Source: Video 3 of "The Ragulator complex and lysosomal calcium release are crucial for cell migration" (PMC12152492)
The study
The authors examine what the lysosomal calcium channel TRPML1 and the lysosomal Ragulator complex do in immune cell migration and myosin IIA activity, using cell lines, mouse bone marrow-derived dendritic cells (BMDCs) and mouse inflammation models.

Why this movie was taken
It is one of a set of four conditions (DMSO control, a TRPML1 agonist, the TRPML1 antagonist MLSI-3, and the myosin II inhibitor blebbistatin). This one is the MLSI-3 condition. Wild-type BMDCs, treated with LPS, were embedded in a 3D type I collagen gel (1.5 mg/ml) in a chemotaxis chamber with the chemokine CCL19 (5 µg/ml) on one side; which side of the frame is not stated. MLSI-3 (16 µM) was given for 2 h before and during filming. Single panel, greyscale, apparently transmitted light; no fluorescent marker is mentioned. Confocal time-lapse microscope, one image per minute; 51 frames in the file. No clock or scale bar is visible in the frames supplied.

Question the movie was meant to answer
How do the shape and movement of a dendritic cell in collagen behave over time when TRPML1 is blocked?

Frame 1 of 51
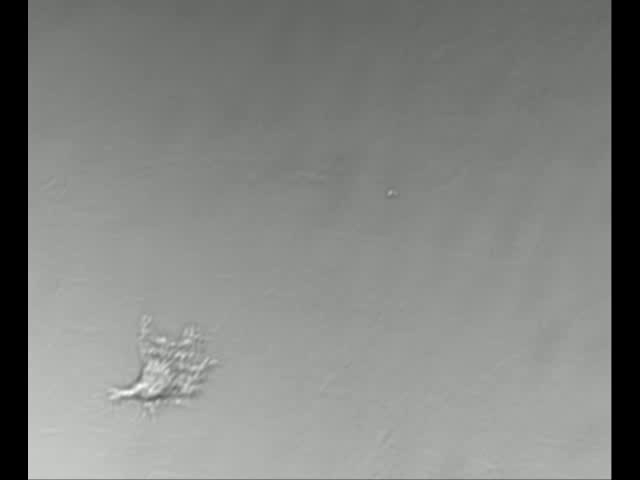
This is a dendritic cell matured with LPS, which normally raises the chemokine receptor CCR7 and makes the cell a fast migrant toward CCL19, as on the way to a lymph node. In a collagen gel such cells move largely without strong adhesion: branched actin pushes veils and dendrites into the pores at the front, while myosin IIA contracts the cortex behind, driving the nucleus and cell body through gaps and retracting the tail. In earlier work on dendritic cells, calcium leaving lysosomes through TRPML1 sustained myosin IIA activity at the rear. MLSI-3 blocks that channel, so the test is whether the cell can still keep one front, pull in its rear and advance. The drug has already acted for 2 h, so this frame is not an untreated baseline.

The cell is already asymmetric. One side spreads into a broad, ruffled fan with several branching protrusions, including a slender upright one, and the opposite side tapers into a single thick process. The fan is probably the actin-rich front and the taper the rear, but one still image cannot settle this, nor show whether the cell is moving. Myosin and calcium are not labelled, so contractility must be inferred from shape and retraction.

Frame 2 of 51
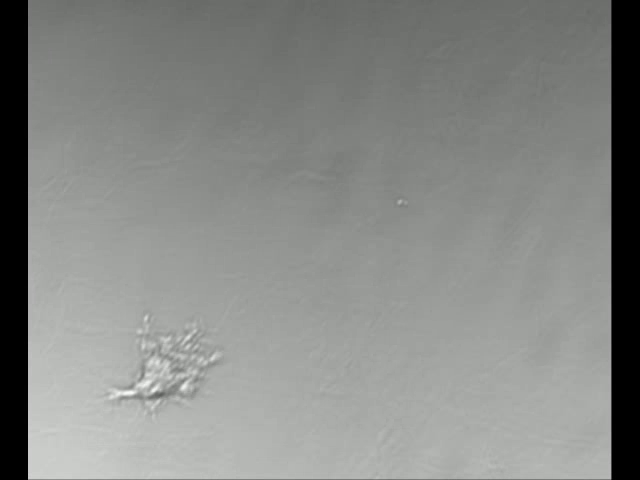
The cell remodels its broad side within a minute but does not advance. The ruffles of the fan have rearranged into oblique, roughly parallel folds, and the process at its far corner has become thicker and blunter. The slender upright process, by contrast, stays in place with small changes in outline. This fast turnover fits branched actin assembling and collapsing as the veils probe the collagen pores, so protrusion evidently persists after more than two hours in MLSI-3, and it supports reading the fan as the actin-rich side.

The tapered process has neither shortened nor shifted its tip, and the cell body keeps its position. That would fit weak myosin IIA contraction at the rear, but one minute is too short to tell: an untreated dendritic cell can also pause, and a tail held by collagen would look the same. The short spikes beneath the body persist too, so protrusion is not confined to the fan.

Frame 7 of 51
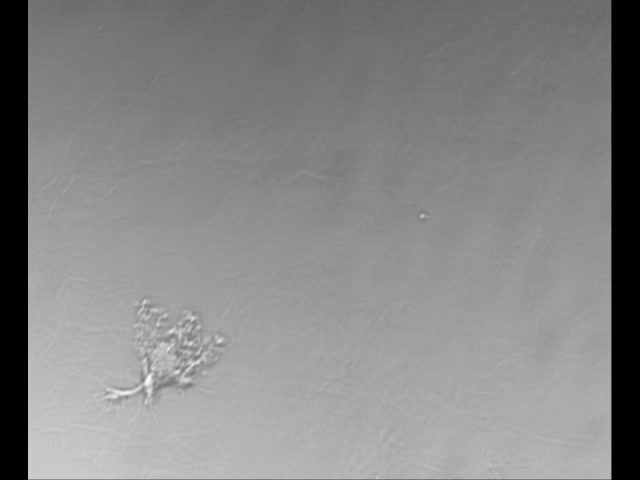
The cell keeps pushing its front outward while its rear stays put, so over five minutes it stretches more than it travels. The slender upright process broadens from about frame 4 and by now has lengthened into a veil-bearing lobe, separated by a cleft from the older fan, which is itself dividing into lobes. Arp2/3-driven actin is probably building these competing veils, with no one of them yet dominating.

The rounded, granular cell body, which probably holds the nucleus, edges toward the fan by a small fraction of the cell's length, supporting the front-rear reading. The tapered process does not follow: its branched tip holds its place, and its base and the neighbouring lower process are drawn into narrow stalks. Protrusive pull with too little myosin IIA contraction behind would give this shape, as expected if TRPML1 block limits calcium for myosin. A tail caught on collagen, or a normal pause before retraction, remains possible.

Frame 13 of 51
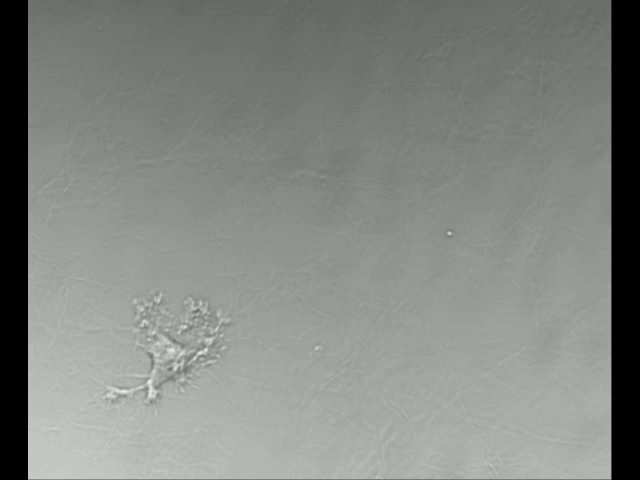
The cell keeps its front active but splits it instead of moving. Over these six minutes the upright lobe widens and forks at its tip, and the cleft between it and the fan opens into a wide gap by frame 13. The fan also sends out a thin spike at frame 9 that is gone a minute later, so individual probes are short-lived while the two main lobes persist. Both probably keep recruiting branched actin, with neither suppressing the other.

The tail tip and lower process still hold their places, and the tail shaft looks thinner. Between these holds and the lobes, the body changes from rounded to angular with concave edges, most clearly at frames 12 and 13, though a slight focus shift may sharpen this outline. Such edges suggest tension across the cell. Protrusions could be stretching it passively, or some myosin IIA contraction could remain without releasing the tail, so MLSI-3 need not have abolished contractility.

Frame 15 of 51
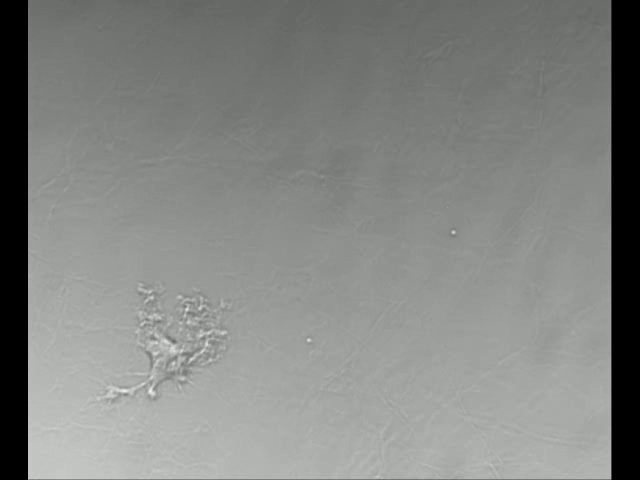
The cell keeps investing in both rival fronts, and its rear probes outward too instead of following. The upright lobe lengthens within a minute, one arm of its fork pushing out a knobbed tip that then spreads sideways, while the lobe behind it stays narrow. The fan fills in between its sub-lobes to become a lacy sheet by frame 15. Such quick extension and infilling fits branched actin pushing veils through collagen pores, but the cell body does not move up behind either lobe.

At the rear, the two processes behave differently. The bulk of the tail tip stays exactly in place and only extends fine spikes, so it can still protrude locally while acting as an anchor. The neighbouring lower process loses its spikes and shortens a little into a smooth knob, a small local retraction that could reflect residual myosin IIA contraction or simple actin loss and recoil. Probably the rear is poorly contractile and weakly able to suppress protrusion, though two minutes in one cell cannot establish that MLSI-3 is the cause.

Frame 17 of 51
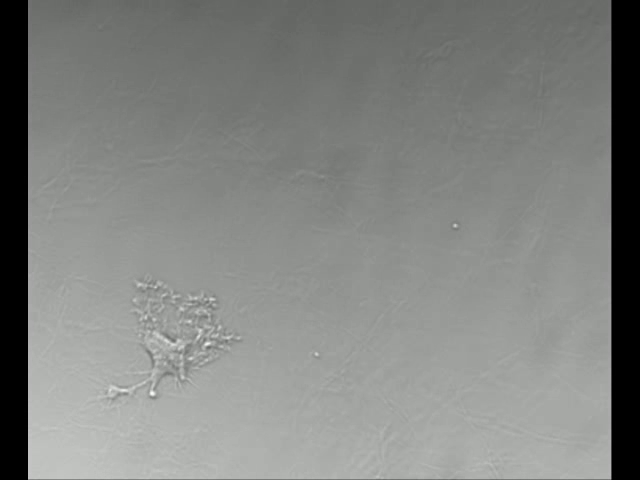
The cell begins to merge its two rival fronts, and its rear edge starts to lift after a pause. The upright lobe spreads sideways and the fan's near edge reaches toward it, so by frame 17 a lacy veil bridges much of the outer part of the gap, leaving thinner, open areas nearer the body. Meanwhile the fan's upper corner withdraws and a spiky tip pushes out lower on its flank. Branched actin is probably being redistributed along one broad front, so the split described earlier was not a stable commitment to two fronts, although overlapping veils at different depths could look joined.

The centre of the body barely moves, but its rear edge pulls up into an arch between the two lower processes, and a straight ridge faces the gap with another running toward the spikes below. Material is therefore being drawn forward from the rear edge, by residual myosin IIA contraction or by pull from the front. The tail shaft thins while its tip holds, and the lower knob sits on a narrower stalk without shortening further. The body's rear thus yields while the tail does not, consistent with reduced myosin IIA activity under MLSI-3 but also with a tail held by collagen.

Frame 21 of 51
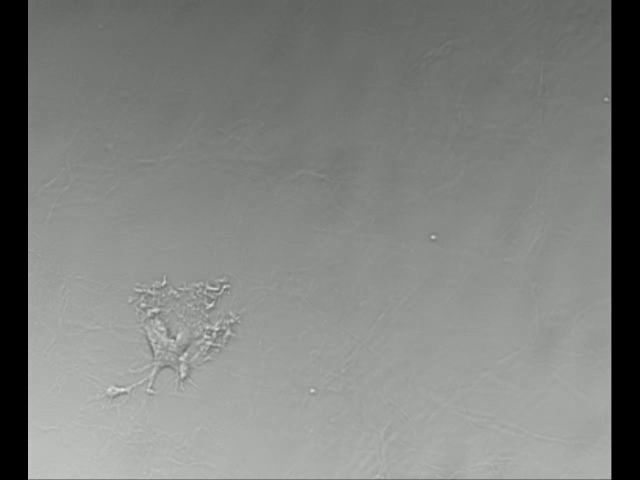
The cell dissolves and rebuilds the link between its fronts, so its leading side is dynamic but still does not pull the whole cell forward. The bridging veil seen at frame 17 opens by frames 18-19, then a thin strand re-closes the outer gap at frame 20 and a finer lacy sheet fills behind it by frame 21. The merger described earlier was therefore not lasting. Meanwhile the fan splits along its flank, its upper part pushing outward. Branched actin is probably assembling and collapsing locally, with no veil gaining lasting dominance.

The granular body now extends an arm into the base of the upright lobe and thins, as its rear edge rises into a deeper arch between the lower processes. This small forward shift of material suggests pulling from the front or residual myosin IIA contraction. The lower knob shrinks slightly, but the tail tip holds, so the rear remains only partly coupled to the front.

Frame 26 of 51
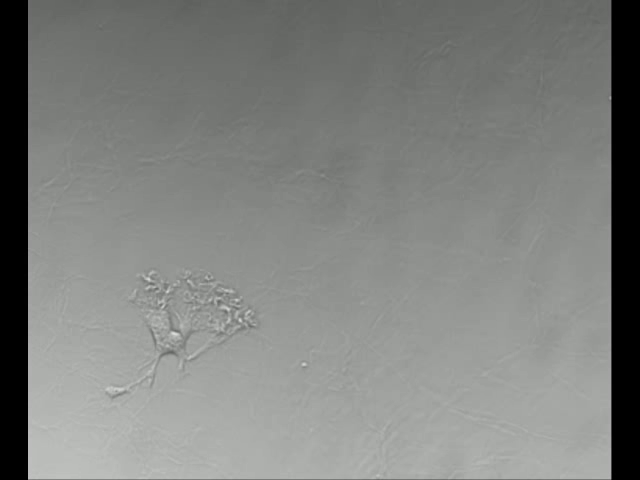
The cell now gathers its protrusions into one broad front, strips them from its flank and rear, and moves its body up in a distinct step. Over frames 23-26 the fan's outer corner pushes forward and the separate veils fill into an almost continuous lacy arc, with only a narrow cleft beside the upright lobe. The fan's lower flank loses its veils, leaving a thin, straight strand to that corner. Branched actin is probably being concentrated at the outer edge.

The spiky protrusion beneath the body rounds into a knob at frame 22, then shrinks to a thin stump by frame 24. Over the same five minutes the rear edge of the body rises by about an eighth of the starting cell length, faster than in the first minutes of the movie, and the middle process thins and loses its knob. Body and rear material can therefore be moved forward under MLSI-3, by residual myosin IIA contraction or by pull from the front. The tail tip sheds most of its fine spikes but holds its place, so the cell stretches further. Tail release remains the missing step, whether from weak contraction or a catch on collagen.

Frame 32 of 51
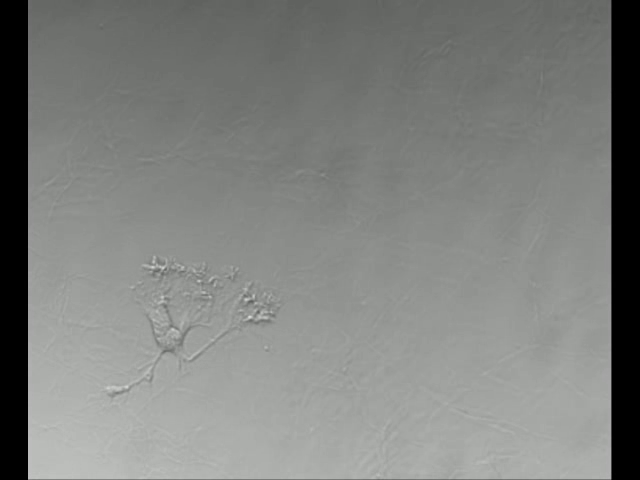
The cell drives its leading edge further out but breaks it up again, so the single broad front described at frame 26 did not last. From frames 27-29 the lacy arc separates into ruffled clusters. By frame 30 the upper ones line up as a thin, broken band, while the outer-corner cluster pushes away along its straight strand and opens a wide gap. The veils between this rim and the body thin to fine strands, so ruffling, and probably branched actin assembly, is now concentrated at the far edge.

The granular body barely moves, becoming rounder with concave edges beside it, and stays linked to the outer cluster only by thin processes. At the rear, the middle process shortens to a small nub on the tail shaft and the tail tip becomes slimmer, yet it keeps its place. The cell can thus withdraw minor rear material without bringing its body forward. Weak myosin IIA contraction under MLSI-3 would explain this, but a tail or nucleus held by the collagen could too.

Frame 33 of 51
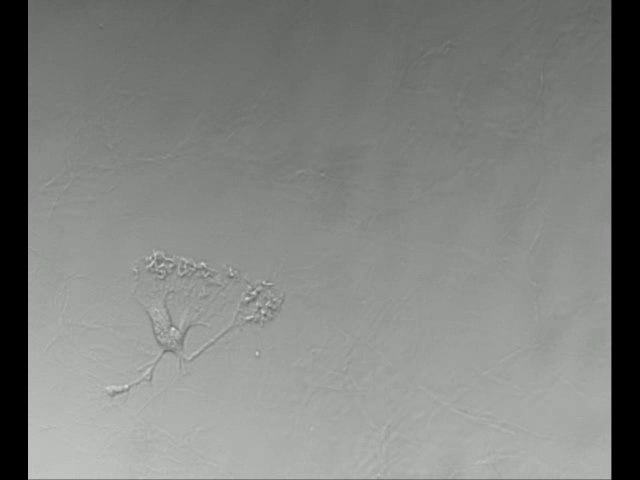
The cell concentrates its ruffling still more at the outer rim. Within a minute the ruffles at the tip of the upright lobe and just behind the rim are mostly lost, while the rim clusters grow coarser, draw closer together and edge slightly outward. The outer-corner cluster also rounds into a denser tangle of folds. Branched actin is probably collapsing in the inner veils while continuing to assemble at the far edge.

Behind the rim, the base of the upright lobe changes from ridged to finely granular, continuous with the body. Cytoplasm and organelles may be entering this lobe, as if it were becoming the favoured path, but a small focus change could also expose them, and the rounded part of the body has not moved. The tail tip and the nub on its shaft hold their places. Front activity therefore still is not matched by rear retraction, although one minute adds little to the case for weak myosin IIA contraction.

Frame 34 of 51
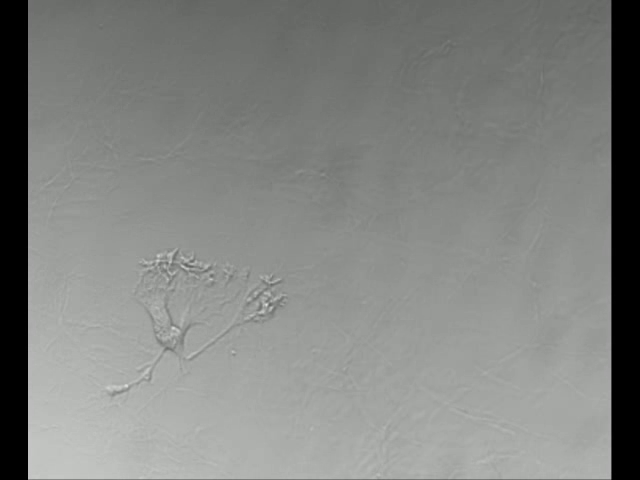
The cell reshapes its rim within a minute but gains almost no ground, so ruffle turnover remains fast while the rest of the cell stays put. The curled, separate ruffles above the upright lobe open into longer, straighter folds with pointed tips and join into one cluster. The outer-corner tangle loosens, with a spiky tuft pushing from its upper side, so its compaction at frame 33 was brief. Between them, small, faint tufts partly fill the gap. Branched actin is probably folding and extending these veils through collagen pores, although a slight focus change could alter how sharp the folds look.

The granular material still occupies the base of the upright lobe, which modestly supports cytoplasm having entered it, but the rounded body does not follow. The tail tip, its shaft and the straight strand to the outer corner also hold. Protrusion thus remains uncoupled from rear retraction, consistent with weak myosin IIA contraction but not proof of it.

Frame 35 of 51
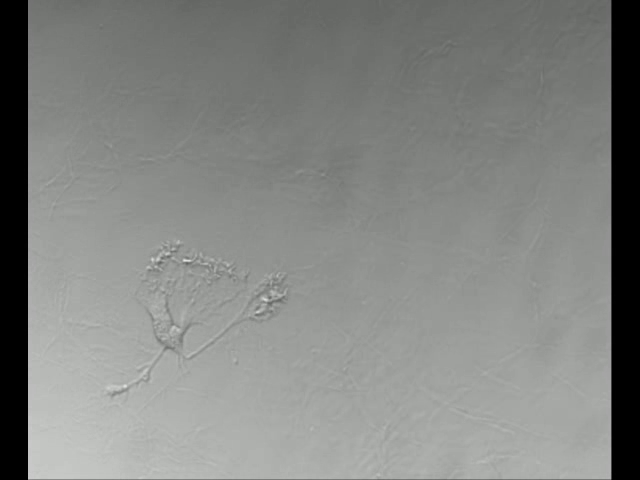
The cell extends one part of its rim and joins up another within a minute, while everything behind stays anchored. Above the upright lobe, the rim bulges outward by a small step as its near corner draws in, and the long folds of frame 34 are replaced by short, knobby ruffles. Beside this bulge, the faint tufts that lay in the gap now form a nearly continuous ruffled band reaching toward the outer-corner cluster, which tightens again. Branched actin is probably being rebuilt along the rim, so neighbouring clusters join and part over minutes without one taking over. Collagen fibres also come into view differently here, so a slight focus change may account for some of the finer ruffle texture.

The granular body, the straight strand and the tail tip hold their places, and the granular material in the upright lobe advances no further. Protrusion still does not bring the rear along, as expected if MLSI-3 weakens myosin IIA contraction, though anchorage in collagen remains possible.

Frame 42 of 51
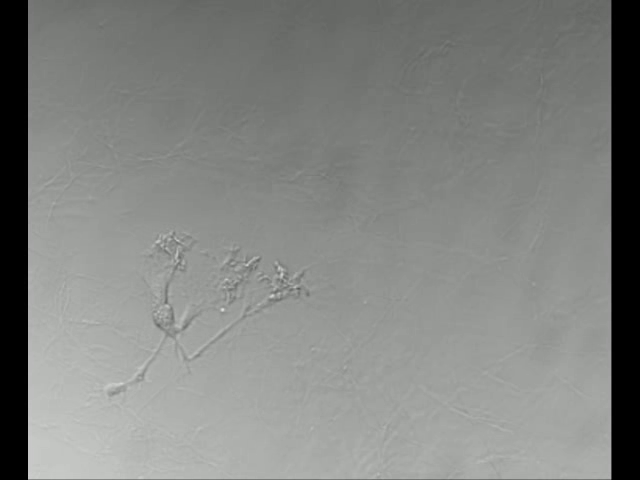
The cell now draws its body into the base of the upright lobe, a small forward step that the rear still does not share. Over frames 39-42 the granular mass, probably holding the nucleus, compacts into an oval there, while the former lower body narrows to a junction of thin strands. This supports the earlier guess that cytoplasm was entering this lobe. Residual myosin IIA contraction could squeeze the body forward, or front tension could pull it: from frames 38-39 the margin of the lobe that faces the other fronts thickens into a cord running from the granular mass to the ruffles, while a faint veil still fills the rest of the lobe.

The front, however, splits again. The ruffled band breaks near the upright lobe, and its remainder shifts toward the outer-corner cluster, which pushes further outward. Branched actin probably still feeds rival fronts, so the body has entered one lobe without the others being withdrawn.

The tail tip sheds its spikes and rounds into a smooth knob but holds its place. MLSI-3 therefore has not stopped body movement, though tail release still fails, through weak contraction or anchorage.

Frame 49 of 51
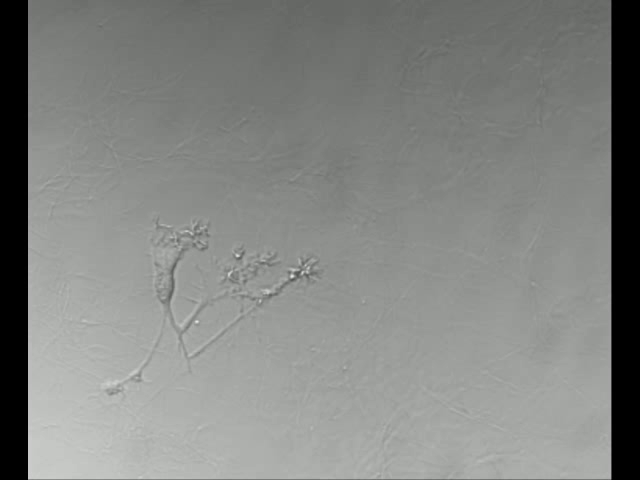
The cell now commits its body to the upright lobe, its clearest forward step so far, while the rear stretches instead of letting go. The granular mass stays oval through frame 44, then loosens into a long column filling the lobe by frame 47. Its rear end then lifts off the strand junction, leaving a narrow stalk by frame 49. Residual myosin IIA contraction could squeeze cytoplasm and probably the nucleus forward, or pull from the lobe's ruffled cap, which has widened and edged outward, could draw them in. In these minutes the rear edge of the body advances more than twice as fast as its average over the earlier frames, so body translocation is clearly not abolished under MLSI-3.

The rival fronts persist. The middle cluster becomes joined by a ruffled strand to the outer arm, whose tip still creeps outward, so branched actin probably remains active at several sites.

The tail shaft lengthens and thins, and its tip roughens again without moving. With the body advancing, failed tail release now stands out more clearly, though collagen anchorage could still explain it.

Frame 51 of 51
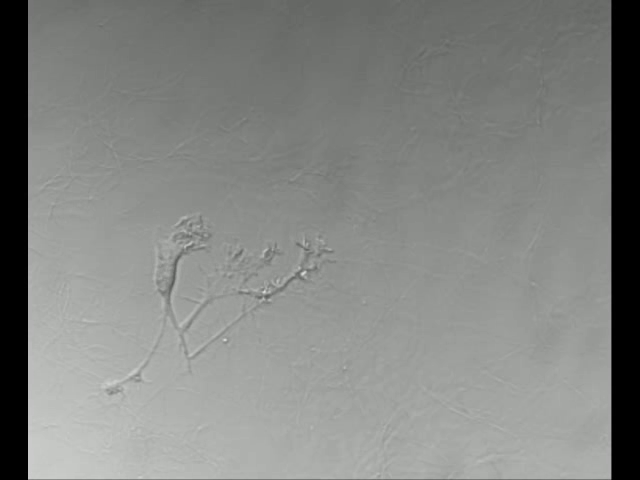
The cell ends the movie narrowing its favoured front while keeping its rivals alive. Over these two minutes the ruffled cap of the upright lobe loses the spike on its far corner and gathers into one tuft on the side facing the other fronts, bulging slightly outward. The granular column's rear end keeps rising at about its recent pace, so the body is still moving into this lobe. Meanwhile the middle cluster breaks into two tufts and thins to a faint lacework, and the outer arm's star-shaped tip splits into a fork whose arms reach further out. Branched actin is probably collapsing and reassembling at each site independently.

The tail tip and the strand junction hold their places. Over 50 minutes under MLSI-3, this cell protrudes vigorously and advances its body by almost nine-tenths of its starting length, but never releases its tail or withdraws its competing arms. That fits weakened rather than absent myosin IIA contraction, although collagen anchorage is not excluded. Tail holding alone is not decisive: a cell in the DMSO movie also kept its tail end in place for about 50 minutes before reeling it in, but behind a compact body with short dendrites, so the persistent long arms are the more distinctive feature here.

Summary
A mature dendritic cell moves through collagen by pushing actin-rich veils into the pores, while myosin IIA squeezes the nucleus and cytoplasm forward, retracts losing protrusions and releases the tail. With TRPML1 blocked by MLSI-3, this cell protruded strongly and moved its body, but kept its tail and its side arms. In the first 15 minutes its broad front split into an upright lobe and a fan, while the tail tip held. The lobes joined and parted (frames 17-21), then formed one lacy arc by frame 26 as small flank and rear processes withdrew. From frame 27 the arc broke up, and the outer cluster moved away on a long strand. The body advanced in steps (frames 1-8, 15-26 and 34-51) with pauses between, entering the upright lobe and moving fastest up it after frame 44. By frame 51 its rear edge had moved almost nine-tenths of a starting cell length, about as far as the lobe's leading edge, leaving a long tail and a branched arm. Branched actin and residual myosin IIA contraction are inferred, not labelled.

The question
Under MLSI-3 this cell becomes progressively longer and more branched, with rapidly changing veils and stepwise body movement. Its body and front advance together while the tail tip stays in place throughout (frames 1, 26, 51), and competing arms persist (frames 35, 51). Weak myosin IIA contraction would explain the shape: dendritic cells lacking the Ragulator subunit Lamtor1, which have less phosphorylated myosin light chain, also elongate because the uropod fails to retract (PMC8184920). Yet some rear processes shortened and the body did advance, so contractility was probably not absent; pull from the front and collagen anchorage remain alternatives. The sister movies sharpen this. A DMSO cell also holds its tail end for about 50 minutes, while its body creeps forward, then reels it in; the agonist cell does so sooner and travels far; blebbistatin cells lie stretched and almost still. Tail holding for 50 minutes is therefore not specific to MLSI-3, and this body is not evidently slower than the DMSO cell's; the long rival arms, absent from the compact DMSO cell, differ most. Attribution to TRPML1 needs many cells per condition. Chemotaxis cannot be judged without the CCL19 direction.

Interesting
First, the outer arm stays active far from the granular body: its tip ruffles, advances and forks (frames 35-51). Distant fronts may sustain actin assembly independently. The activity is clear, the independence uncertain; sever the strand by laser in cells expressing an actin reporter. In other work, microtubule loss in remote protrusions triggers the actomyosin contraction that retracts them (PMC7265309), so label microtubules too.

Second, the strand to the outer arm keeps its bend almost fixed from frame 26 to 51 while the rear of the body moves away by about half a starting cell length. A second anchor, or a collagen fibre snagging the strand, might hold the cell besides the tail. I am fairly sure of the nearly fixed bend, not its cause; image collagen by reflection, label adhesions and vary pore size.

Third, the body moves in steps separated by pauses, about half of its path by frame 35 and the fastest part after frame 44, and finally into only one of the lobes. A wide enough path for the nucleus, rather than the most active veil, might decide the winner, since leukocyte nuclei are reported to steer cells along the path of least resistance (cited in PMC7265309). Here it is a guess from one event; label nucleus, microtubule-organising centre and myosin IIA, and test channels of different widths.

